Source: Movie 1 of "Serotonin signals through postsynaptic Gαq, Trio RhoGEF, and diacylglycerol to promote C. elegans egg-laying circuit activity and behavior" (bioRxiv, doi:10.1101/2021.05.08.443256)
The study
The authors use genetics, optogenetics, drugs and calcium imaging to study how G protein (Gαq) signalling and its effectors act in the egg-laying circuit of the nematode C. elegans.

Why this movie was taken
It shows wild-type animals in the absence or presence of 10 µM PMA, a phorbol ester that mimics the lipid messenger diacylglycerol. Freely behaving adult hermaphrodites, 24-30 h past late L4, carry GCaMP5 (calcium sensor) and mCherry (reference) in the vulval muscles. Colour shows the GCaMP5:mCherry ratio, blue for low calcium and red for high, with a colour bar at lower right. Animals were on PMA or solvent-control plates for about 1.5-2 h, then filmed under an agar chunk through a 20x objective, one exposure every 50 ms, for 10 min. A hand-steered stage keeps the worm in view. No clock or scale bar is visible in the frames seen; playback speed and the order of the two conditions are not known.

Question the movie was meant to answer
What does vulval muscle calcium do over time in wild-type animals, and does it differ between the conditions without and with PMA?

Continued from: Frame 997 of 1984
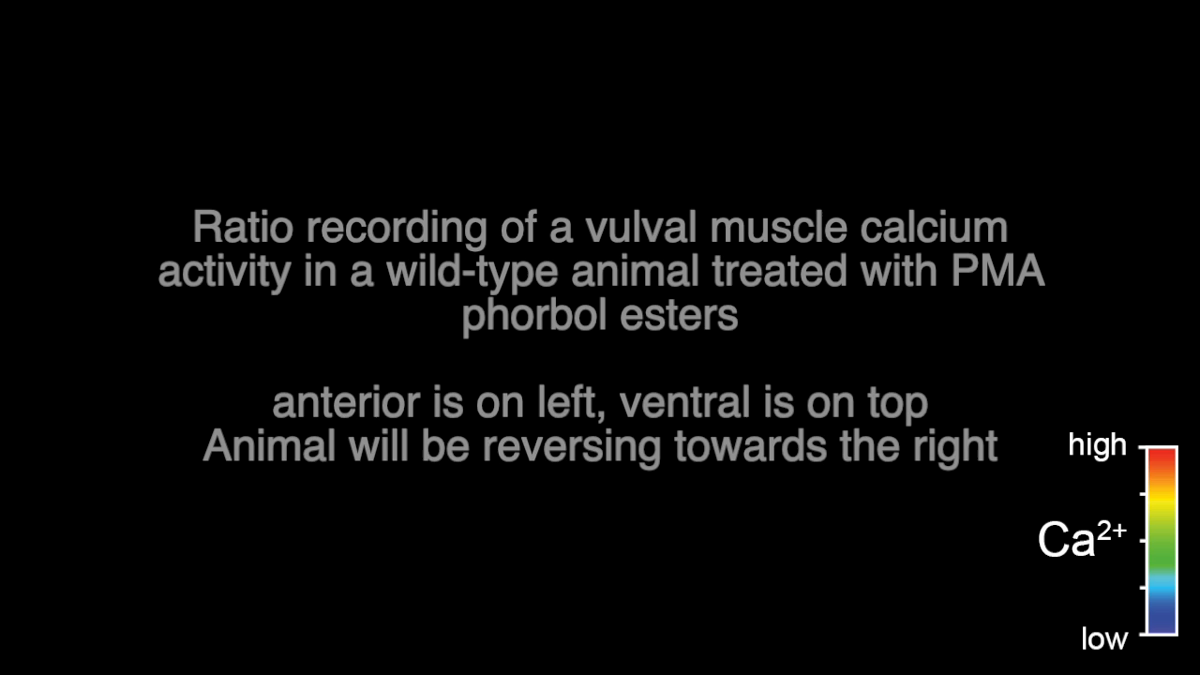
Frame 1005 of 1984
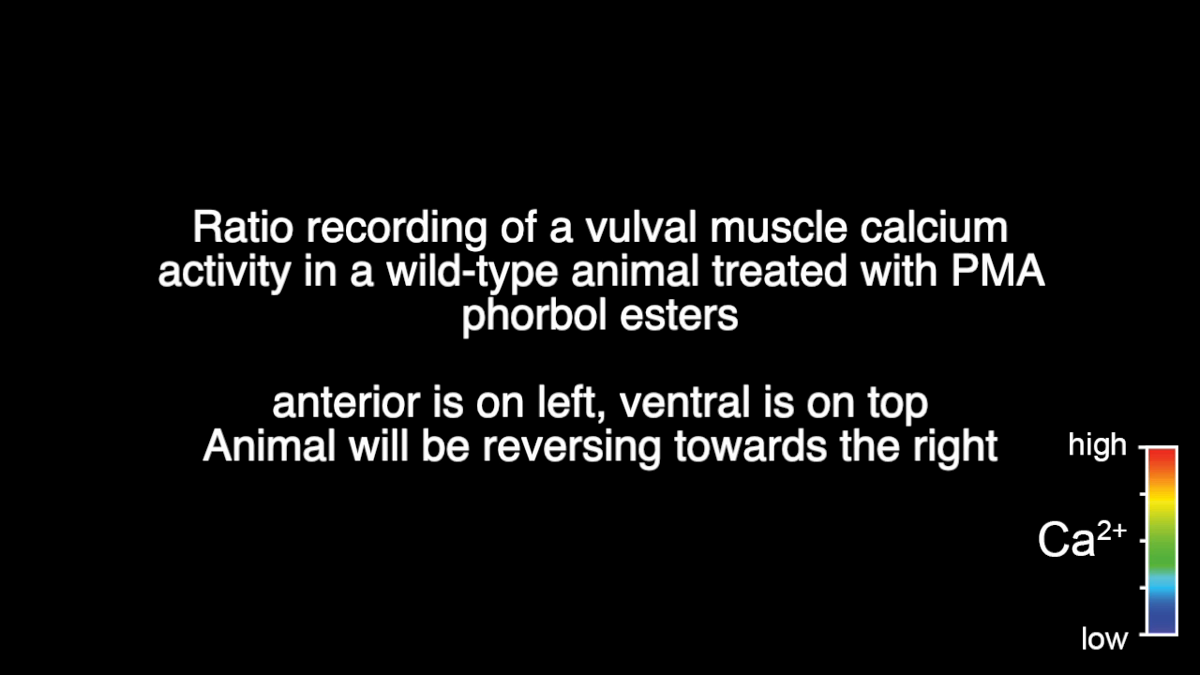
The PMA-treated worm's vulval muscles are still not on view. Its title card has only become fully legible, with unchanged wording, so this interval says nothing about calcium, contraction or egg laying under the drug.

The control animal does set a limit on the coming comparison. Its muscles already drove both groups to the top of the ratio scale, so a stronger PMA peak could be hidden by the display's ceiling. An effect would show more clearly as shorter rests between joint transients, longer plateaus, or fewer one-sided events. More frequent but otherwise normal transients would fit greater transmitter release, perhaps through UNC-13, while slower recovery might suggest altered muscle excitability or calcium clearance. Neither pattern would identify the site of action alone, because prolonged synaptic drive can also delay recovery, and one animal per condition cannot separate treatment from circuit state.

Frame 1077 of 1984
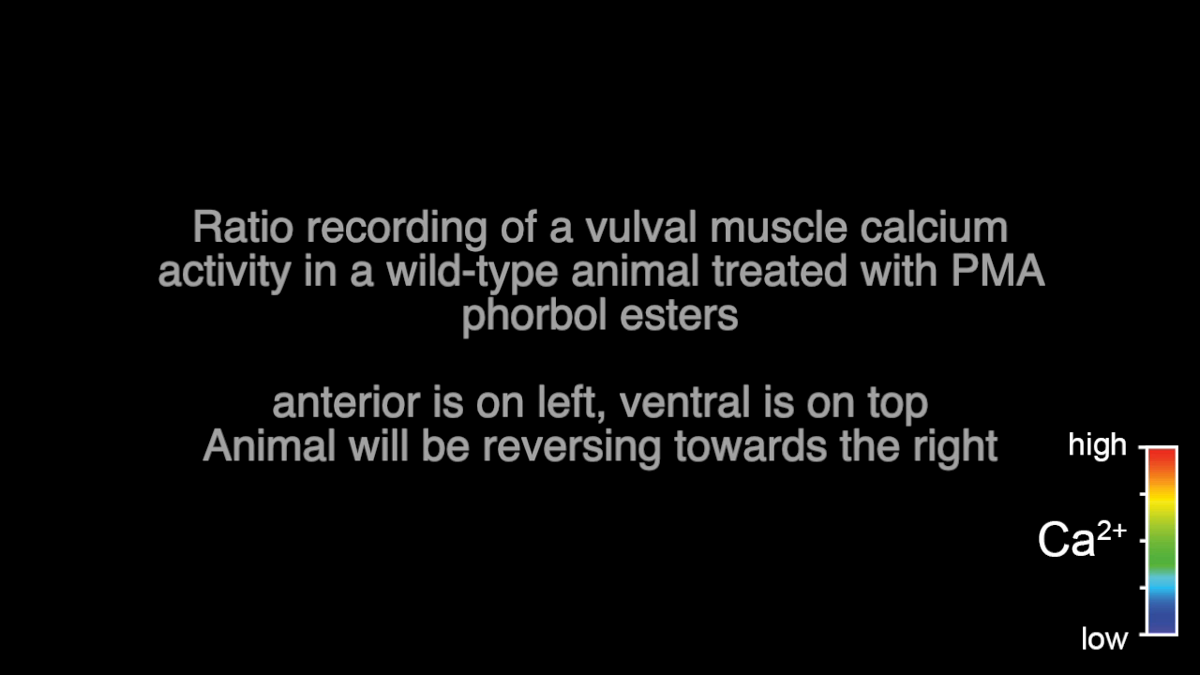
The PMA-treated worm's vulval muscles are still out of view. Its title card is only fading, so these frames say nothing about calcium, contraction or egg release under the drug.

PMA bypasses phospholipase Cβ without making IP3, so any extra transients here would not need the drug to release IP3-gated calcium stores directly. They would more likely come from greater transmitter release or easier opening of voltage-gated channels, with the animal's own Gαq still supplying some IP3. A weak effect would be harder to read: in mammalian cells, long phorbol ester exposure can deplete protein kinase C, and whether that happens in these worms within 2 h is unknown. A muscle that looks normal would therefore not rule out a role for diacylglycerol.

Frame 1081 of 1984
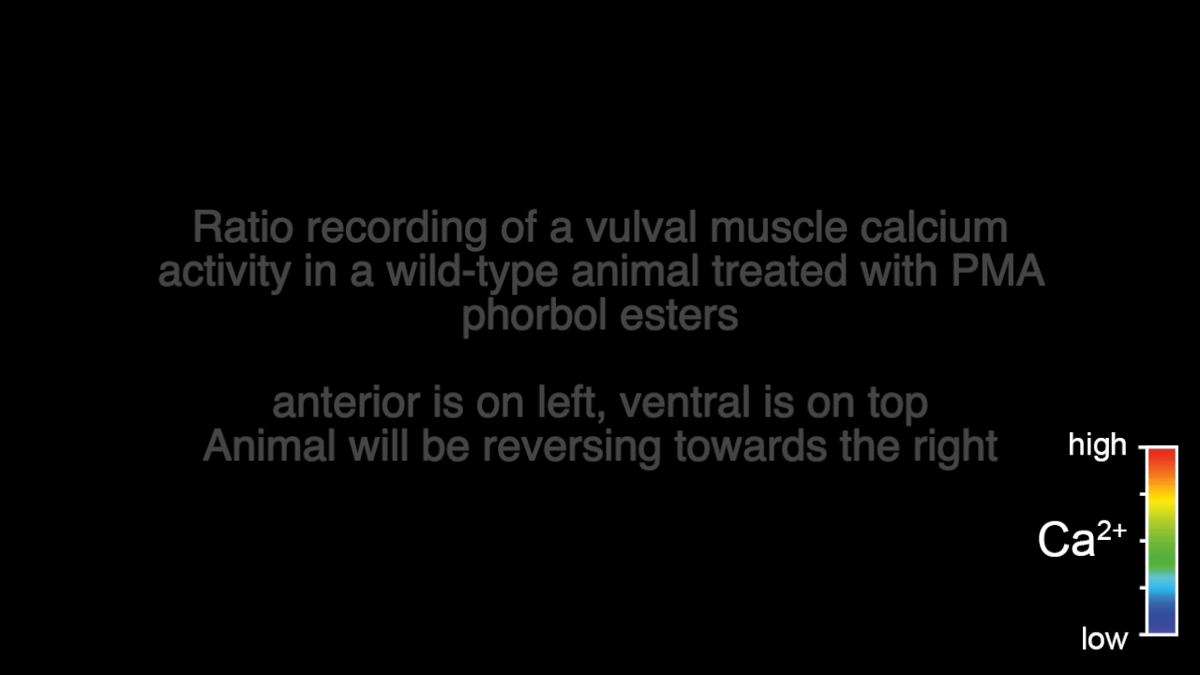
The PMA-treated worm's vulval muscles are still hidden behind the fading title card, so this interval shows nothing about their calcium, contraction or egg release, and the drug's effect remains unmeasured.

The drug reaches the whole animal, which matters once the muscles appear. From other work, phorbol esters raise acetylcholine release at worm neuromuscular junctions, so PMA could strengthen locomotor input to the vulval muscles as well as HSN and VC output. Larger transients locked to body bends would fit the locomotor route, while joint transients that ignore bend phase, like the control's strong one at frame 544, would fit egg-laying circuit drive or greater excitability in the muscle itself. The timing of firing against bending may therefore say more about where PMA acts than peak height does.

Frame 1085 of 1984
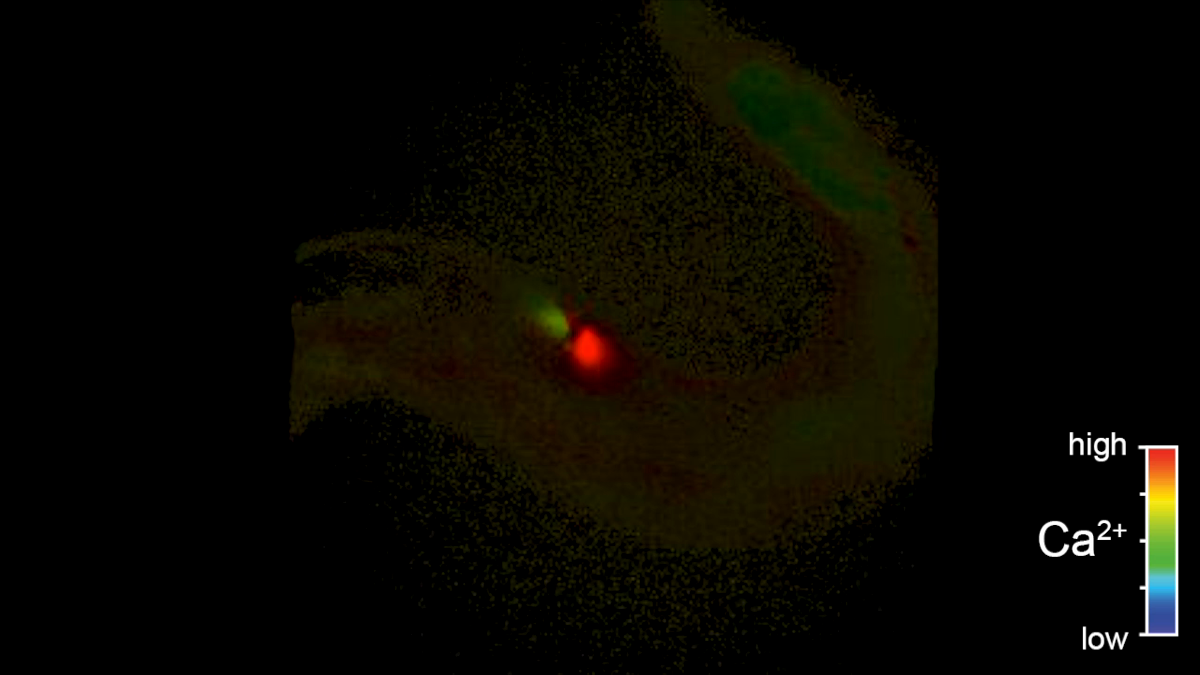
The PMA-treated worm's vulval muscles come into view already firing, and unevenly. Calcium in the tail-side, posterior group is at the top of the ratio scale, while the head-side group across the vulva is only a little above the middling level the control showed at rest. About two hours on the drug has therefore not locked both groups into joint activity, and diacylglycerol mimicry still leaves room for one-sided activity. The clip opens mid-transient, so onset, duration and this animal's resting level are unknown.

The body is deeply bent ventrally on the tail side of the vulva. If the worm is reversing as its card says, that bend should be travelling toward the vulva, so locomotor acetylcholine reaching the posterior group first is a plausible trigger. However, the forward-crawling control also favoured its posterior group, so this asymmetry alone is evidence for neither reversal input nor PMA. No egg is visible outside. What matters next is whether the head-side group joins.

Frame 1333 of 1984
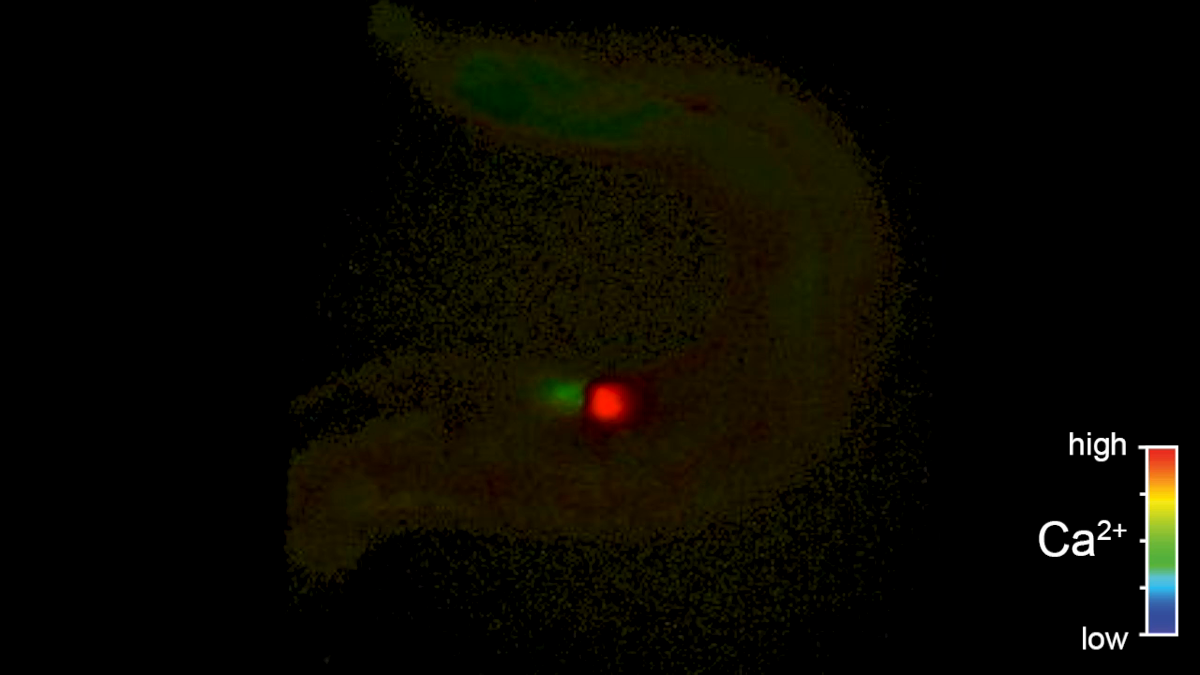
The PMA-treated worm's vulval muscles run through a cycle tied to the body bend: the posterior group leads, both groups fire together, then both recover and the posterior group leads again. The one-sided state at frame 1085 therefore looks like the start of a joint transient, not a separate event. Both groups are at the top of the scale at 1126 and 1168 as the vulva rides through the ventral bend, then back near the control's resting level by 1209 and 1250.

They stay near rest on the outside of the curve at 1292, apart from a small posterior rise. By 1333, at the edge of a new ventral bend, the posterior group fires fully while its partner rests. The tail leads, so locomotor acetylcholine reaching the posterior group first is now better supported, perhaps strengthened by PMA.

Recovery is intact, arguing against sustained calcium elevation. Firing is not clearly more frequent than in the control, and no egg is visible outside.

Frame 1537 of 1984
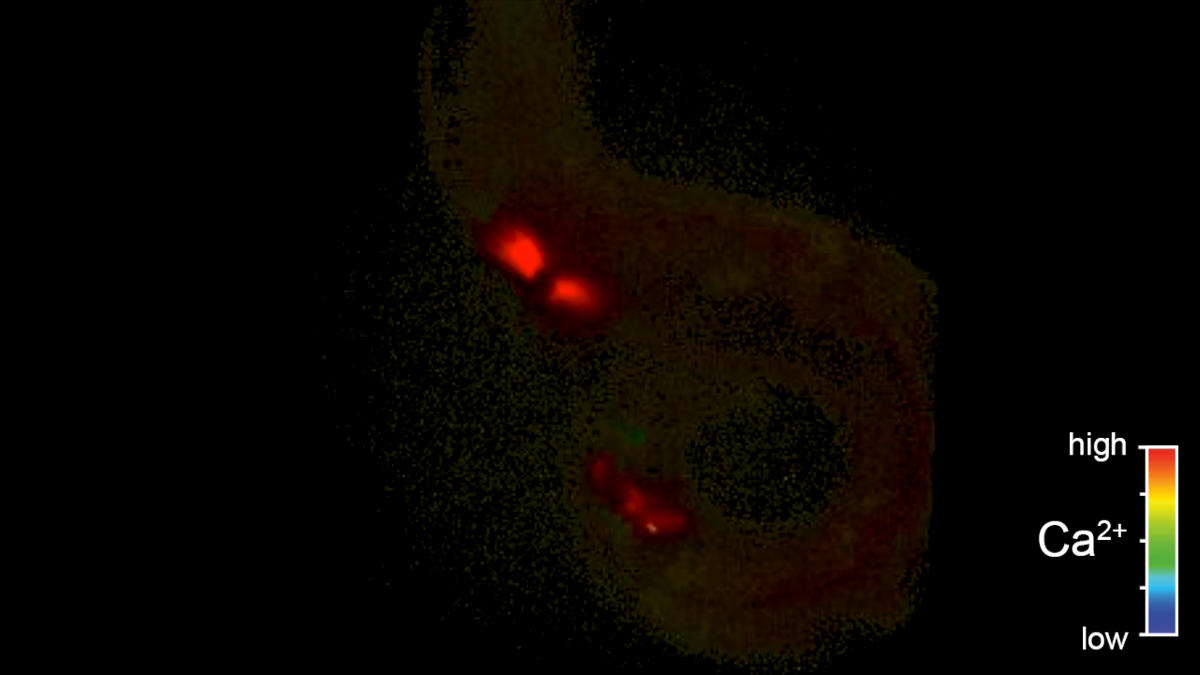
The PMA-treated worm's vulval muscles complete the bend-linked transient, rest briefly, then fire again, this time out of step with the ventral bend. In the first transient the posterior group leads, its partner rises partway from about frame 1341 and joins fully by 1393, and both stay near the ceiling through 1401 and 1435, where the head-side group is brighter. That order matches a wave passing from tail to head as the vulva moves tail-first round the bend.

Both groups have largely recovered by 1469. The posterior group then climbs alone from about 1509 to the ceiling while its partner stays at rest until 1529; by 1537 both are high and have begun to move apart, as the vulva sits on the outside of a local curve. Locomotor acetylcholine alone explains this poorly; HSN and VC drive or greater muscle excitability, perhaps promoted by PMA, probably contributes. The shorter rest would fit more frequent firing, but one interval is weak evidence. No egg is visible outside.

A steady high signal in the trailing end, which curls ventrally toward the vulva, is not vulval muscle; it probably comes from other cells expressing the sensor. The card makes this end the head, but it tapers to a point and the control had a similar patch toward its tail, so this clip's head and tail labels are less secure.

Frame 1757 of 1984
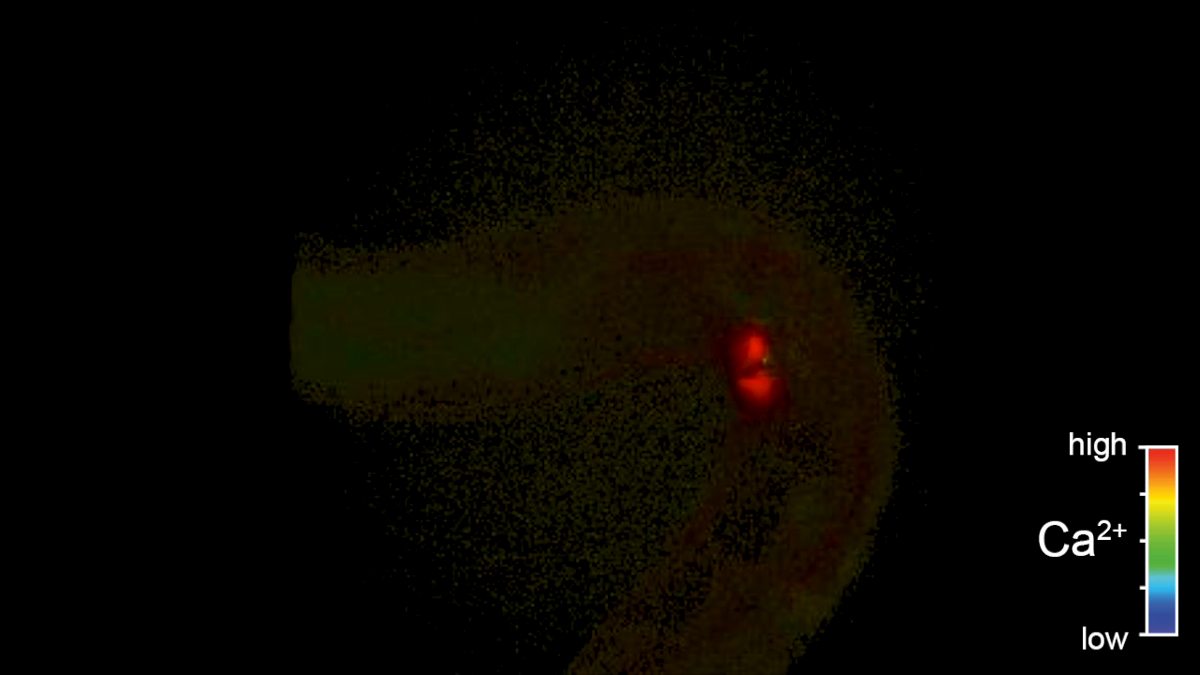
The PMA-treated worm's vulval muscles make the longest contraction in either animal, which appears to open the vulva, and then fire twice more with only partial recovery between. Both groups stay at the ceiling while they move apart, to nearly twice their usual spacing at frame 1565, and close again by 1573. A rounded, faintly lit body bulges beyond the ventral side at about 1541-1573 and is gone by 1589, although the muscles are still as bright. That matches the control's likely egg releases, but the curled end of the body lies just beneath and may scatter some of this light, so release is probable rather than certain.

Between 1641 and 1665 the head-side group falls partway while its posterior partner stays high. Both are high at 1673-1701, dip together at 1709-1713, and are high again from 1721 to 1757.

The opening comes on the outside of the body curve and the later transients as the vulva enters a ventral bend, so locomotor acetylcholine could renew activity without being its only source. Overlapping HSN, VC and locomotor input, perhaps strengthened by PMA, would add new calcium before clearance finishes; greater muscle excitability would look similar. Clearance works, but rest is cut short here.

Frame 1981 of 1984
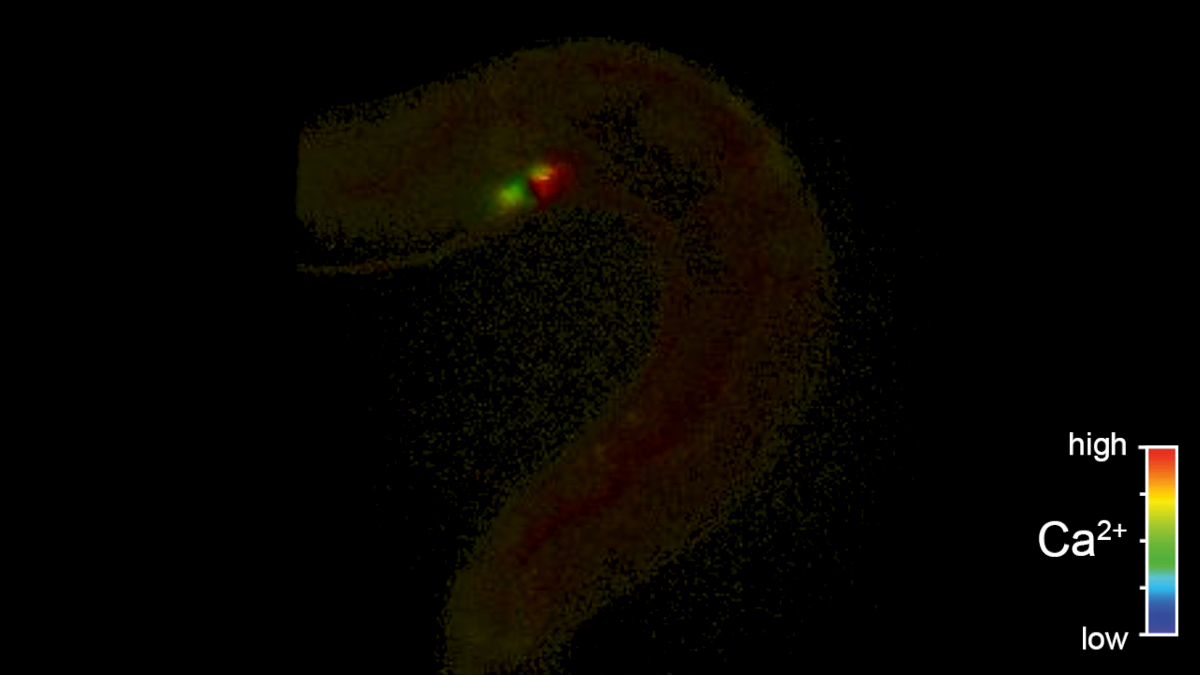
The PMA-treated worm's vulval muscles recover from their sustained activity, then fire twice more, and the two groups swap the lead. Both are near rest by frames 1805 to 1833, so calcium clearance remains effective on the drug. From 1849 to about 1881 the posterior group is at the top of the scale while its partner is only modestly raised; both are back near rest by 1913. At 1921 the head-side group fires first, the posterior joins by about 1937 and then recovers, and by 1981 the posterior is near rest while the head-side group is only beginning to fall. The two groups never move apart, so both events look like twitches.

The vulva pauses just on the head side of the ventral bend, then slides through it to the tail side, so by the card's labels the worm is still travelling tail-first. The lead changes without a change of direction. Bend phase may shift which group is recruited, although uneven HSN or VC drive could do the same.

Across the movie, the PMA animal's muscles rest less than the control's, with seven rises against five in clips of equal length. This suits stronger transmitter release or muscle excitability, though one animal each cannot establish it.

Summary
Neural input and muscle excitability set calcium in the vulval muscles, and joint contraction of the anterior and posterior groups opens the vulva. From other work, HSN, VC and locomotor neurons supply that input, and egg stretch feeds back on it. Gαq makes diacylglycerol, which PMA mimics.

The control muscles first fired a brief, uneven twitch (about 225-253), then two joint transients with partial recovery between them (361-421 and 433-469). Two strong contractions followed (521-593 and 749-845). In each, the groups moved apart to well beyond their usual spacing (541, 793) and closed, and a rounded lit body appeared outside the vulva (545-561, 797-813), probably a laid egg. Under PMA, a joint transient was under way from 1085 to 1193, and the posterior-first sequence repeated at 1313-1453. From 1521 the muscles made the longest contraction, with the groups parting at 1541-1569 and probably releasing an egg. Partial recovery separated it from transients at 1669-1705 and 1717-1773. A posterior twitch at 1845-1893 and a head-first one from 1921 ended the clip. Clearance works in both animals.

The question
The movie answers this partly. Calcium rises in discrete transients in both conditions, some one-sided and some joint, and returns to a similar middling baseline. In clips of nearly equal length, five rises occur in the control and seven on PMA. Both groups are high in about 22% of control and 39% of PMA frames, and neither in about 66% and 33%. So the PMA muscles are active for more of the time, with shorter rests. Incomplete recovery also occurs in the control (425), and peak height cannot be compared because both reach the display ceiling. The control is plainly in an egg-laying bout, which makes the contrast small. Across many animals the study's text reports a larger one, 10 against 2 transients per minute. If every 50 ms exposure is played in turn, these clips would give about 9 and 7 per minute. One animal per condition, different crawling directions and unknown playback speed mean the movie alone proves neither a drug effect nor its site.

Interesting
1. The posterior group often leads (361, 1085, 1313, 1525, 1849), but the head-side group leads at 1921 with no change in travel direction. Bend phase may choose which group fires first. Confidence is low to moderate, because a bright cell cluster lies toward the head by the PMA card but a similar patch lies toward the tail in the control, so one clip's labels may be reversed. Align transients to bend phase in worms whose head is confirmed in brightfield, then silence ventral cord motor neurons optogenetically.

2. Strong contractions begin without a local ventral bend (529-541, 1525-1565), and the control muscles stay quiet during one (691-726). From other work, transients usually peak as the vulva approaches a ventral bend (PMC5142809). Bending may therefore gate twitches, while HSN and VC drive decides full opening. Confidence is moderate. Image HSN, VC and muscle together, with each neuron silenced, with and without PMA.

3. Both groups reach the ceiling several times without moving apart (445-457, 1126-1168, 1393-1429, 1721-1757), and only three contractions do (541, 793, 1541-1569). Joint calcium alone may not open the vulva; vm2 recruitment or an egg in position may be needed. Confidence is moderate for the parting and lower for egg release. Pair calcium imaging with brightfield, resolve vm1 from vm2, and compare with sterile animals.

